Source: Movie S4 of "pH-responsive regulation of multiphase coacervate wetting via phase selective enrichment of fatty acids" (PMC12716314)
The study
The authors make cell-free droplets with two liquid phases, an inner PDDA/PAA phase and an outer DEAE/PAA phase, add the fatty acid linolenic acid (LA), and test how LA and pH affect contact between the phases.

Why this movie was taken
To follow a large droplet population starting at pH 8.3 with 2.5 mM LA, while 4 µL aliquots of carbonate buffer (pH 10, 50 mM) are added locally beside the viewing area. It is MATLAB-processed fluorescence microscopy, not raw signal. White is the outer LA/DEAE/PAA phase (originally Nile Red). PDDA/PAA droplets (originally pyranine) are coloured by the percentage of their area overlapping the outer phase: red is 100%; blue is presumably the low end, with other colours between. Single panel. The label 413 X is playback speed relative to real time. Addition times are not given; the scale bar value is unreadable.

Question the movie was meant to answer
Does the overlap between the two phases change over time with repeated buffer additions, and if so how, and is the response the same each time?

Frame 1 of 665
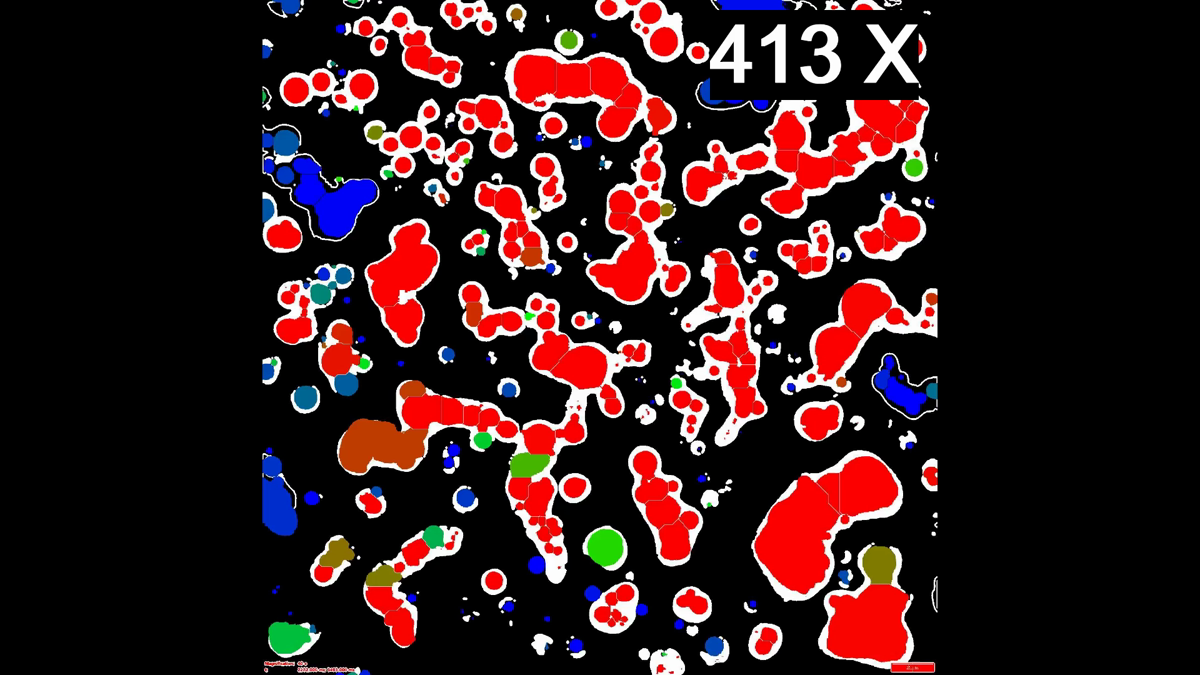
This cell-free system is built from two coacervate liquids that share the polyanion PAA: one is condensed with the permanently charged polycation PDDA, the other with DEAE and linolenic acid (LA). Interfacial tensions decide whether the LA/DEAE/PAA phase engulfs the PDDA/PAA droplets, touches them partially or separates from them. pH should shift that balance, because alkali deprotonates LA, making it more anionic and soap-like, and can neutralise titratable amines on DEAE, whereas PDDA keeps its charge. The local carbonate additions probe whether contact responds, and whether it responds the same way each time as base spreads and is diluted or neutralised.

At this point engulfment dominates: most PDDA/PAA droplets, including nearly all the largest, overlap the outer phase completely. Many cores sit in chains and clusters within a shared outer phase, suggesting that their shells merged while the cores stayed separate or only partly coalesced, although the straight lines between cores are probably segmentation cuts.

The population is not uniform. Some droplets overlap only partly, many small ones hardly at all, and a few large bodies have near-zero overlap inside a thin, detached outer-phase outline. That outline could be a thin shell or a thresholding effect. One frame cannot show whether these are stable variants or droplets already changing.

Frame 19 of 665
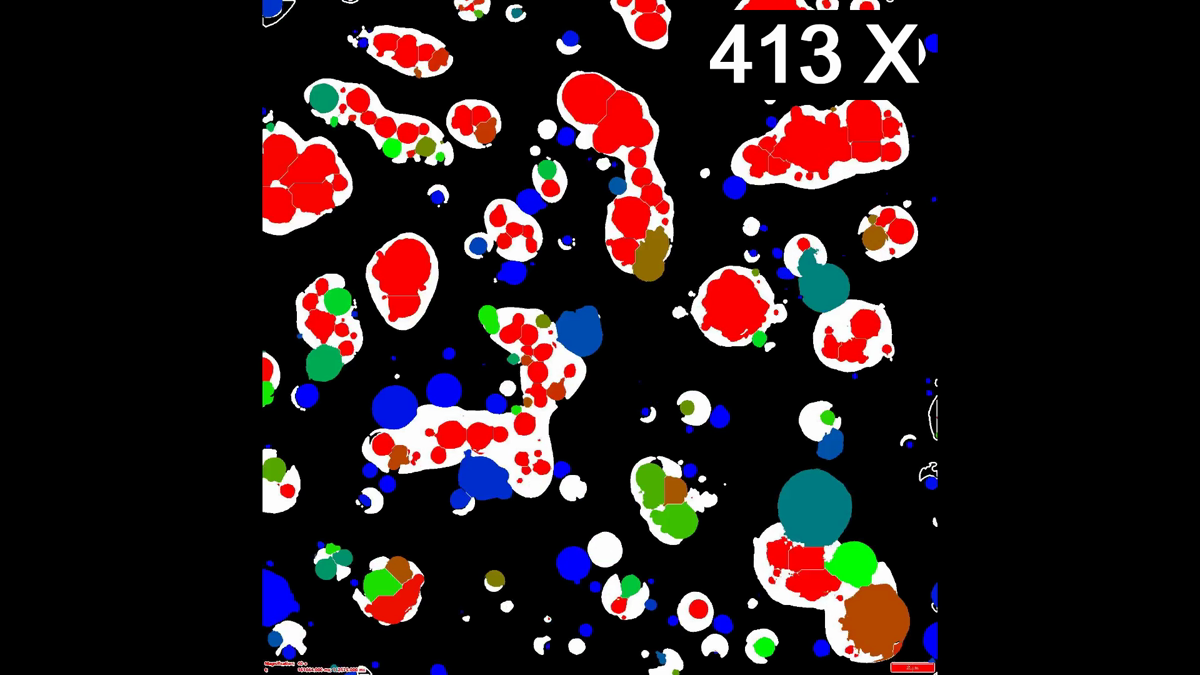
The population leaves its engulfed state in two overlapping steps. After little movement at first, the irregular chains begin to shorten, merge and round up while most large PDDA/PAA cores are still covered. Many cores then emerge at the edge of the LA/DEAE/PAA phase, giving partially engulfed, Janus-like pairs, while small cores remain inside broad outer-phase pools. In the largest cluster, covered cores give way to a big round droplet bulging from the outer phase. Nearly uncovered PDDA/PAA droplets and core-free outer-phase droplets also become more common.

This is probably the response to a first base addition, though none is marked. Alkali could weaken outer-phase cohesion, speeding flow and fusion, and shift the interfacial tensions so that PDDA/PAA gains contact with the surrounding solution. Sudden remobilisation, or flow from the addition, could contribute.

The thin-outlined, near-zero-overlap bodies noted earlier are probably thresholding errors: one large covered body briefly took that form, then read as mostly covered again.

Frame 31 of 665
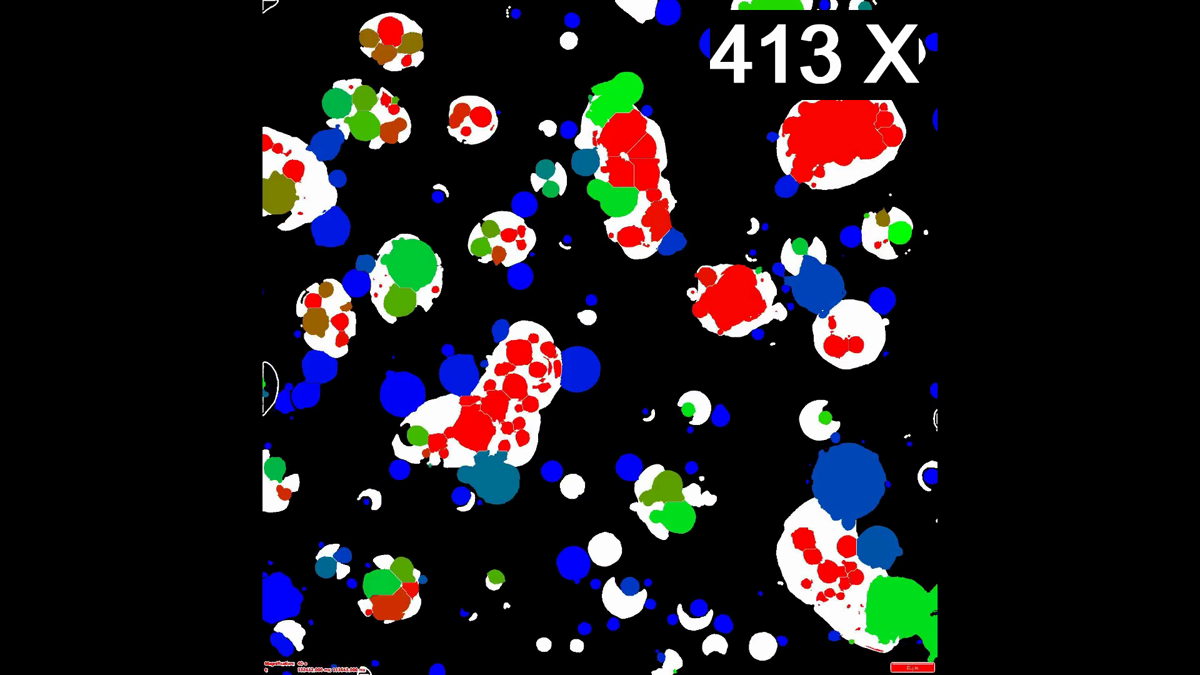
Dewetting continues in one direction: more PDDA/PAA cores emerge and already exposed ones keep losing overlap, with no general re-engulfment. The large teardrop-shaped droplet shows the order: its smaller core opens first, then the main core drops from complete to partial overlap. In the lower cluster, the big bulging cores retreat further from the LA/DEAE/PAA phase, and a small engulfed core elsewhere slips out, leaving its outer phase as a crescent. Most exposed cores stay attached, and one outer-phase droplet bridges two cores, so adhesion weakens without vanishing.

Many interior cores still read as covered, while the branched cluster folds into a compact body. A core probably has to reach the outer surface before a contact line can form and pull it out, so viscous transport would make big pools lag. The large compact bodies on the far side remain mostly covered; thicker shells or weaker base exposure could explain this, and projection can hide vertical escape.

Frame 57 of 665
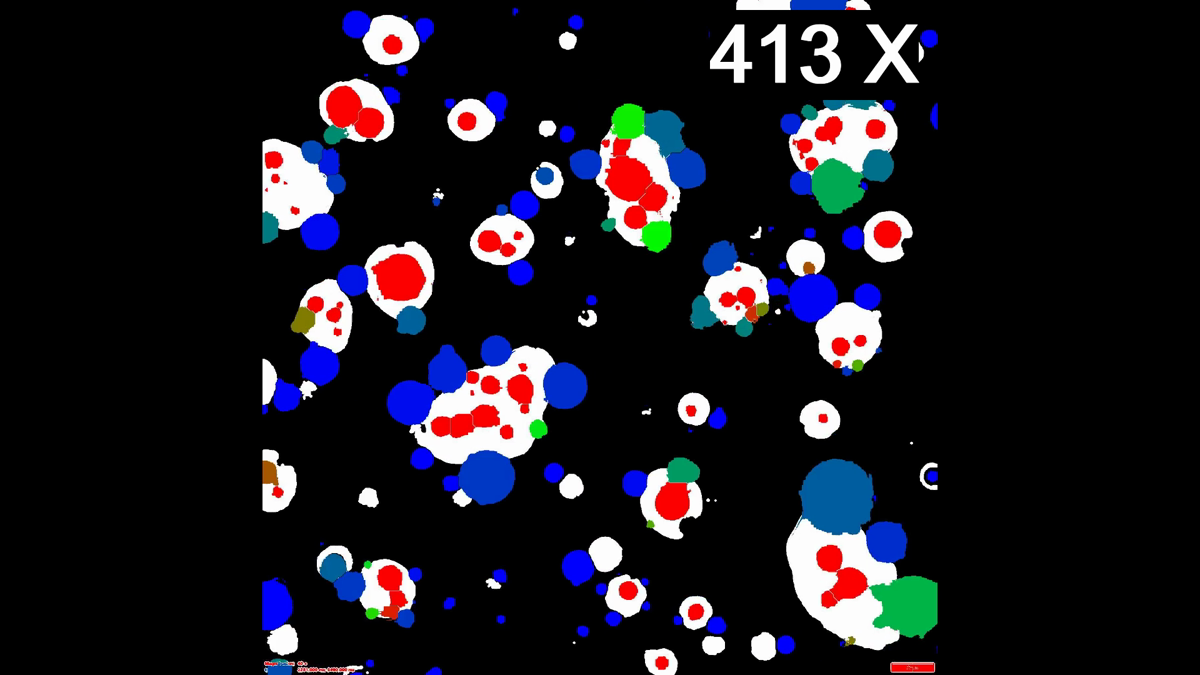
The system first extends its dewetting, then shows the start of a reversal. The lagging compact bodies on the far side open, and their large cores give way to exposed PDDA/PAA droplets around the rim, so their earlier coverage was a delay. In the last view, many Janus-like pairs and crescents have become closed LA/DEAE/PAA droplets with a fully covered core, often near the centre. The microscope clock restarts between these two states, so an unrecorded pause separates them and the change need not have been abrupt.

Re-engulfment is selective: most large, nearly uncovered PDDA/PAA droplets stay outside, still attached, so overlap averaged over the whole population has barely risen. Cores that kept a broad contact probably were drawn back in easily, while strongly expelled ones may face slow spreading or too little outer phase.

The direction fits a falling pH. In this study's companion recordings, alkaline buffer makes the phases dewet, and they wet again slowly as atmospheric CO2 dissolves. The first dewetting was therefore probably the base response and this is probably the recovery, although nothing here reports pH. Projection could make some cores lying above or below look engulfed.

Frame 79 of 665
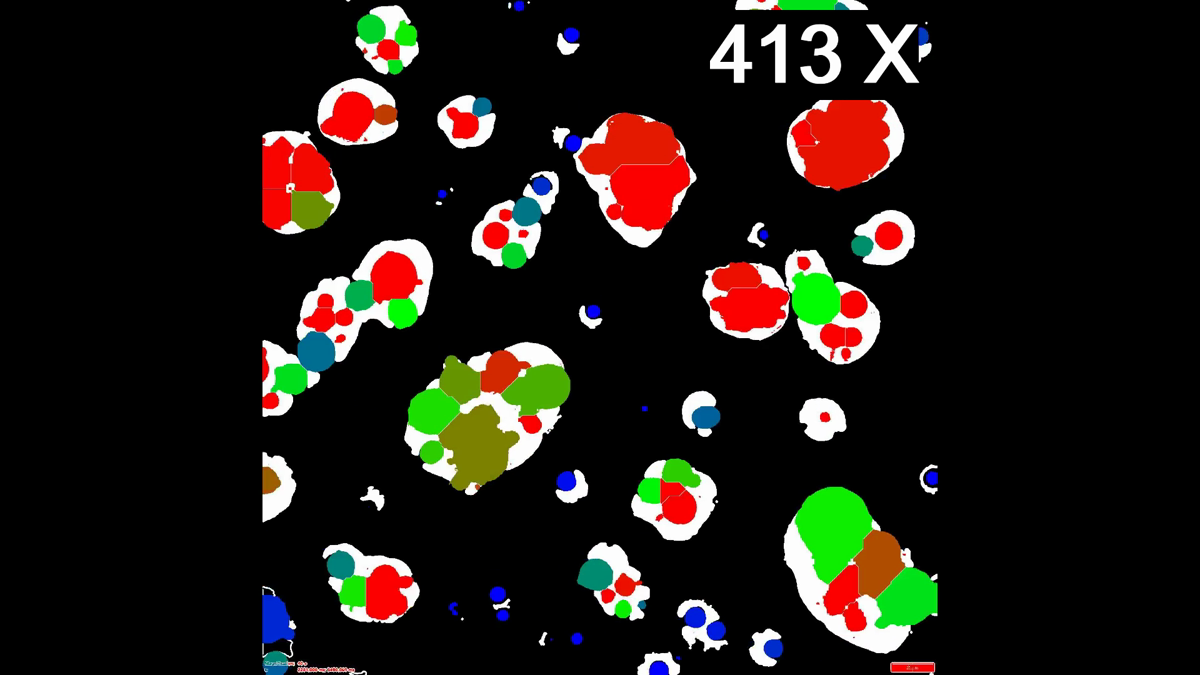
The large exposed PDDA/PAA droplets are now being re-engulfed. After a brief standstill, rim droplets across the field gain overlap over about two minutes of continuous recording. In the largest cluster, nearly bare droplets reach intermediate overlap as the LA/DEAE/PAA phase spreads over them, and two of the upper clusters become almost fully covered. The steepest part of the rise falls across another clock restart, so it contains unrecorded time. These droplets were delayed rather than excluded, and in the big clusters outer phase was not limiting.

Continuing recovery from base, as CO2 lowers the pH, would explain the rising affinity of the outer phase for PDDA/PAA. Bridging cores now help neighbouring outer-phase droplets join into shared bodies. Inside the clusters, cores appear to consolidate into large irregular bodies, but the companion fluorescence view of the largest cluster shows separate round cores packed together, so projection and segmentation have merged cores that merely touch.

Many small pairs still read near zero, and some formerly covered ones do so again. Since crescents or gapped rings surround several, some may be wrapped but under-scored.

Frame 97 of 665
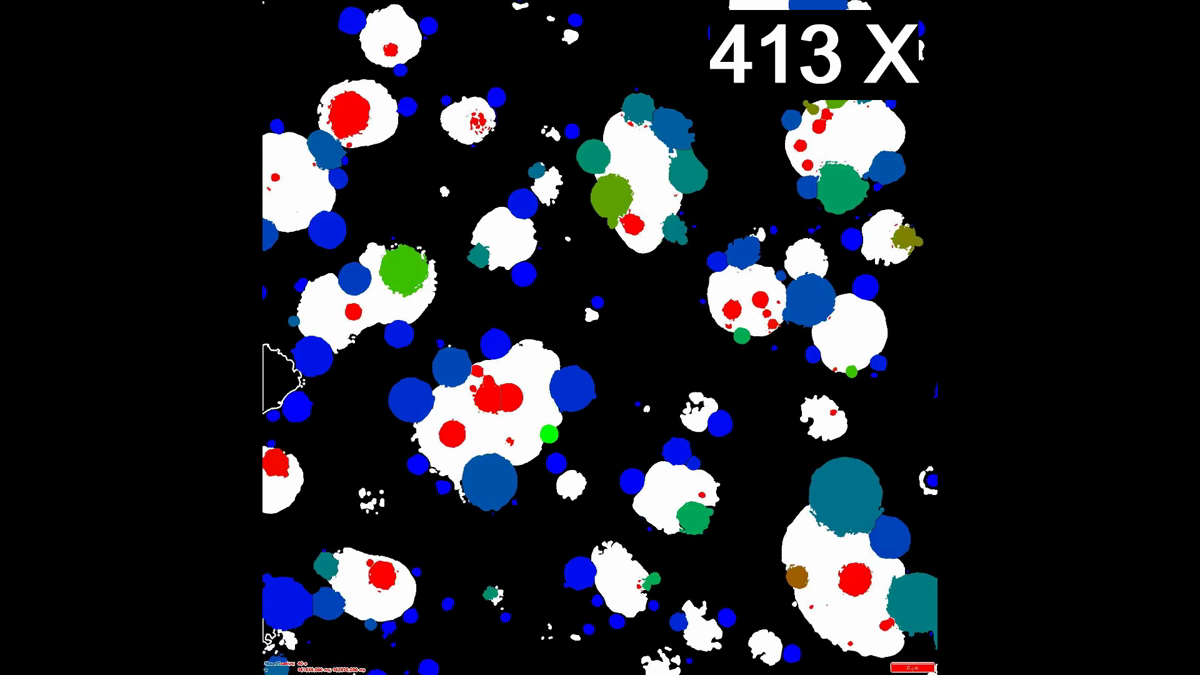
The population reverses again: the LA/DEAE/PAA phase expels PDDA/PAA cores across the whole field. Engulfment holds for the first seconds of a new recording and collapses within the following 40 seconds or so, after which contact shrinks more slowly. Irregular covered bodies give way to round droplets around the rims. Nearly all the large ones remain attached, and one still bridges two outer-phase bodies, so adhesion persists.

The two fully covered upper clusters now open into several separate cores, so their irregular bodies were touching cores rather than fused ones. A few interior cores stay covered, and a large core in the left chain loses coverage late, again suggesting delay before a core reaches the surface.

This fast, field-wide switch is what a new base addition should produce, since alkaline buffer dewets these phases in the companion recordings; neither flank clearly leads. It makes PDDA/PAA–solution contact favourable again, so contact is reversible. More small PDDA/PAA droplets become detectable around the clusters, probably expelled, newly condensed or lifted above the detection limit. The ragged outer-phase margins may be thinning films, or thresholding of weaker signal.

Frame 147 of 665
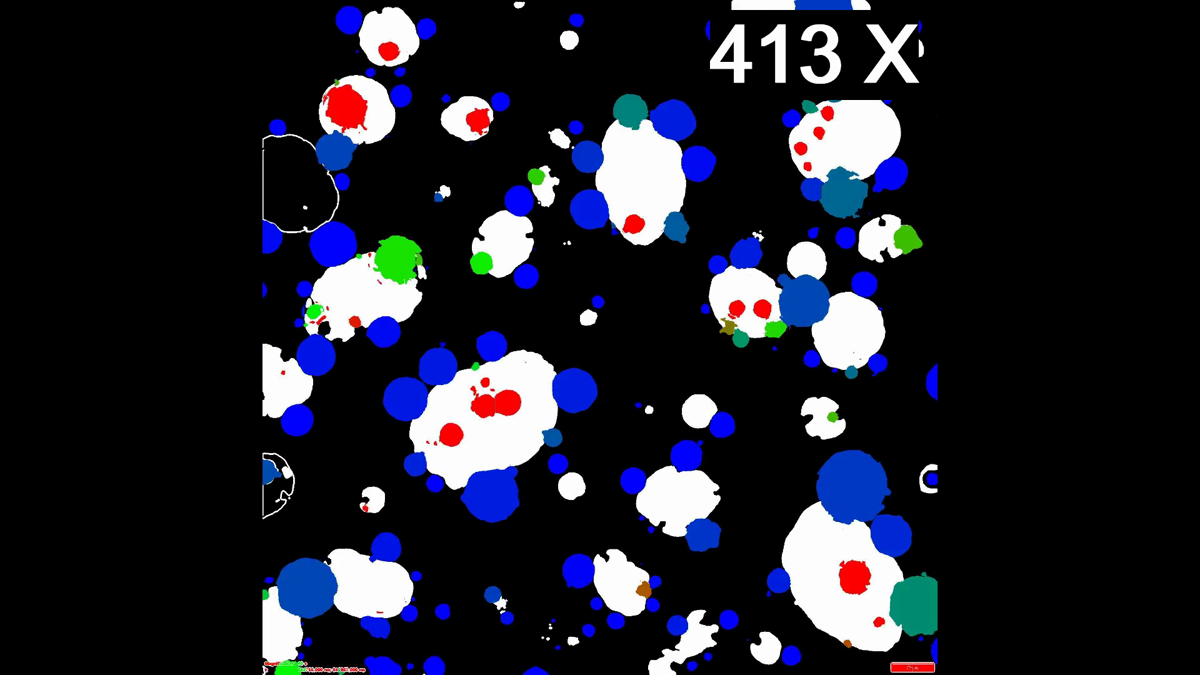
The expelled state now persists and deepens slowly over about 11 minutes, with no new reversal. Rim PDDA/PAA droplets lose more overlap while staying attached; those around the upper middle cluster fall from intermediate to low values. Late escapes continue: a covered core in the lower-left pair leaves to sit on the rim, and a mostly covered droplet on the large right-hand cluster becomes nearly bare. This fits cores reaching the LA/DEAE/PAA surface at different times, while several remain inside or are hidden by projection.

Exposure also lets PDDA/PAA droplets meet. Two from neighbouring outer-phase bodies fuse into an oval that rounds up, showing that they are fluid. The largest outer-phase body smooths and rounds, and ragged small ones fill in, consistent with surface tension or recovering signal.

Not every overlap change is monotonic: one large droplet briefly gains coverage, then loses it. The persistence suggests that the solution is still alkaline enough to favour exposure, with CO2 uptake too slow to have restored wetting yet.

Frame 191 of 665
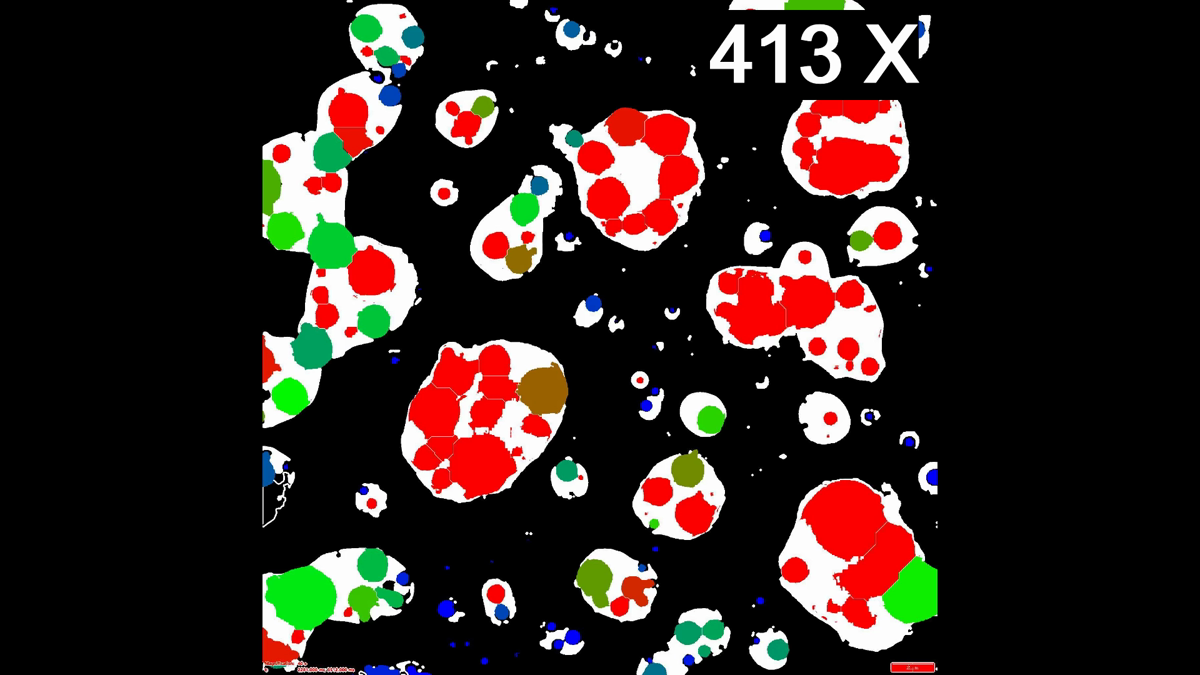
After a quiet start, the system begins a second broad re-engulfment: the LA/DEAE/PAA phase spreads back over PDDA/PAA droplets. It advances across the population from one flank. Clusters on the right gain overlap first, about 19 minutes after the expulsion began, and the middle follows. When the right-hand third has made roughly two-thirds of its gain, the left has made only about a fifth. The final rise to mixed coverage on the left falls across a clock restart, so it was not necessarily abrupt. In the leading cluster, small rim droplets are covered before the large ones, as expected if outer phase has farther to spread over big cores.

A gradual return after a long exposed period fits pH recovery by CO2 uptake and base dilution, not a direct response to base. The staggered order suggests that pH falls first on the right, so base probably lingered on the left, perhaps nearer the addition.

PDDA/PAA droplets again bridge outer-phase bodies, which join into larger shared ones. Many tiny pairs remain exposed, perhaps for lack of outer phase. Contact therefore switches repeatedly, but not identically: here some large clusters lead, whereas earlier the small pairs closed first.

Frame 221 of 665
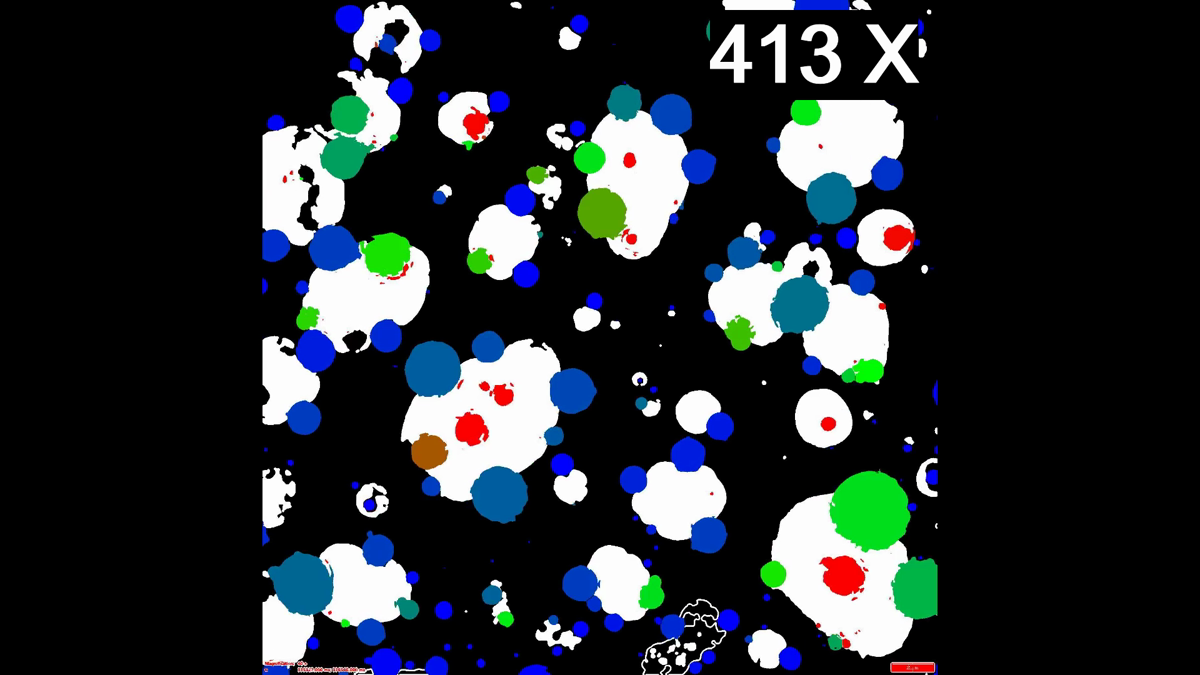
The LA/DEAE/PAA phase expels its PDDA/PAA cores again. Coverage barely changes in the first seconds of this recording, then falls steeply across the field within about two minutes and more slowly afterwards. Some small single-core droplets open first; big clusters lose coverage more gradually as cores surface around the rim, and the right-hand clusters hold contact slightly longer. Large PDDA/PAA droplets mostly stay attached, while a shrinking minority remains covered inside, as after the previous expulsion.

Exposure also reshapes the population: the shared outer phase of the left chain separates into bodies linked by PDDA/PAA droplets, while two partly covered droplets on the largest lower-right cluster fuse and round up. Some dark gaps in the outer phase are probably watery vacuoles: the companion fluorescence view of the central cluster shows round, poorly labelled compartments, and vacuolisation of the outer phase is reported for this system when a basic pH front passes. One covered core briefly reads as a gap, so segmentation errors also occur.

Fast expulsion soon after a restart has now recurred, fitting a new base addition that cuts short the slow recovery. How long the engulfed state lasted is unknown, because the recording was interrupted.

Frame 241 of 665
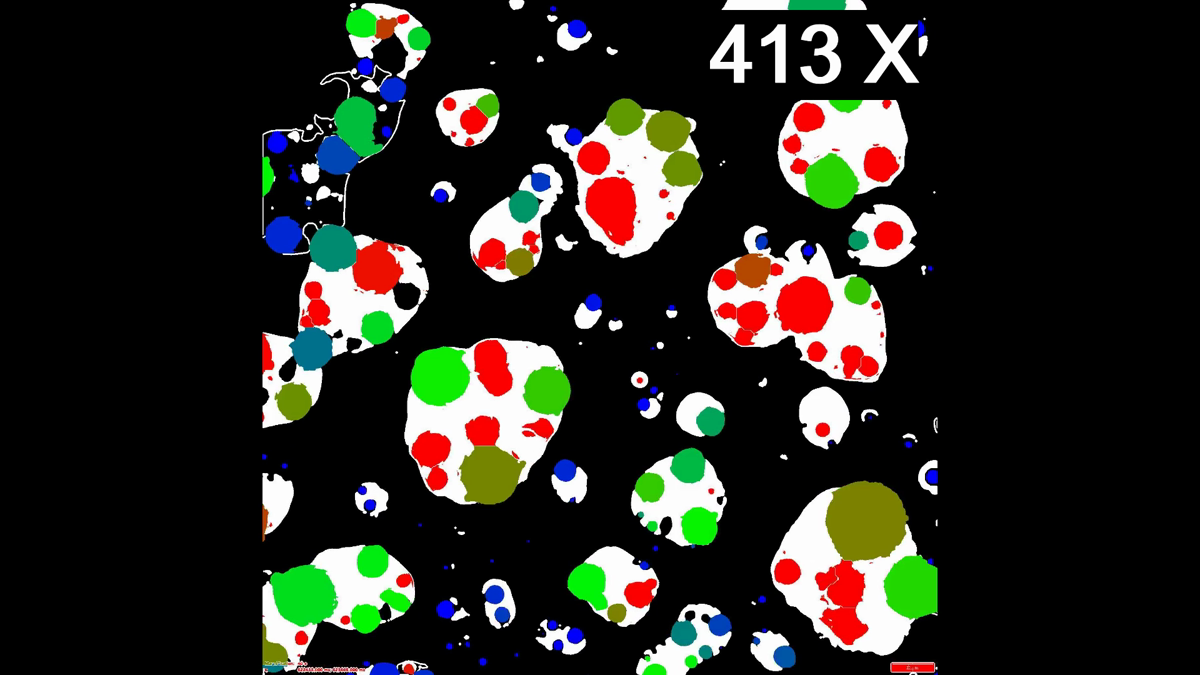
The LA/DEAE/PAA phase re-engulfs its PDDA/PAA droplets for a third time. After a quiet start, coverage rises slightly and then steeply across the field. The three parts of the field now gain contact almost in step, unlike the previous round, although right-hand clusters reach higher coverage and the left chain stays mixed. The exposed period lasted only several minutes, much shorter than the last one. If wetting marks pH recovery, this round's base probably faded sooner, through a smaller effective dose, faster mixing or quicker CO2 uptake.

Size again sets the order within the largest central cluster: several smaller rim droplets become fully covered while the biggest reach only intermediate overlap. In the branched right-hand cluster, however, a large bridging droplet is completely covered, perhaps because outer phase closes over it from both sides. Another PDDA/PAA droplet links a mid-left body to its small neighbour.

Many small pairs stay exposed, so the response remains unequal. Low values inside the hollow outline at the upper left are unreliable, because the outer phase there was filled shortly before.

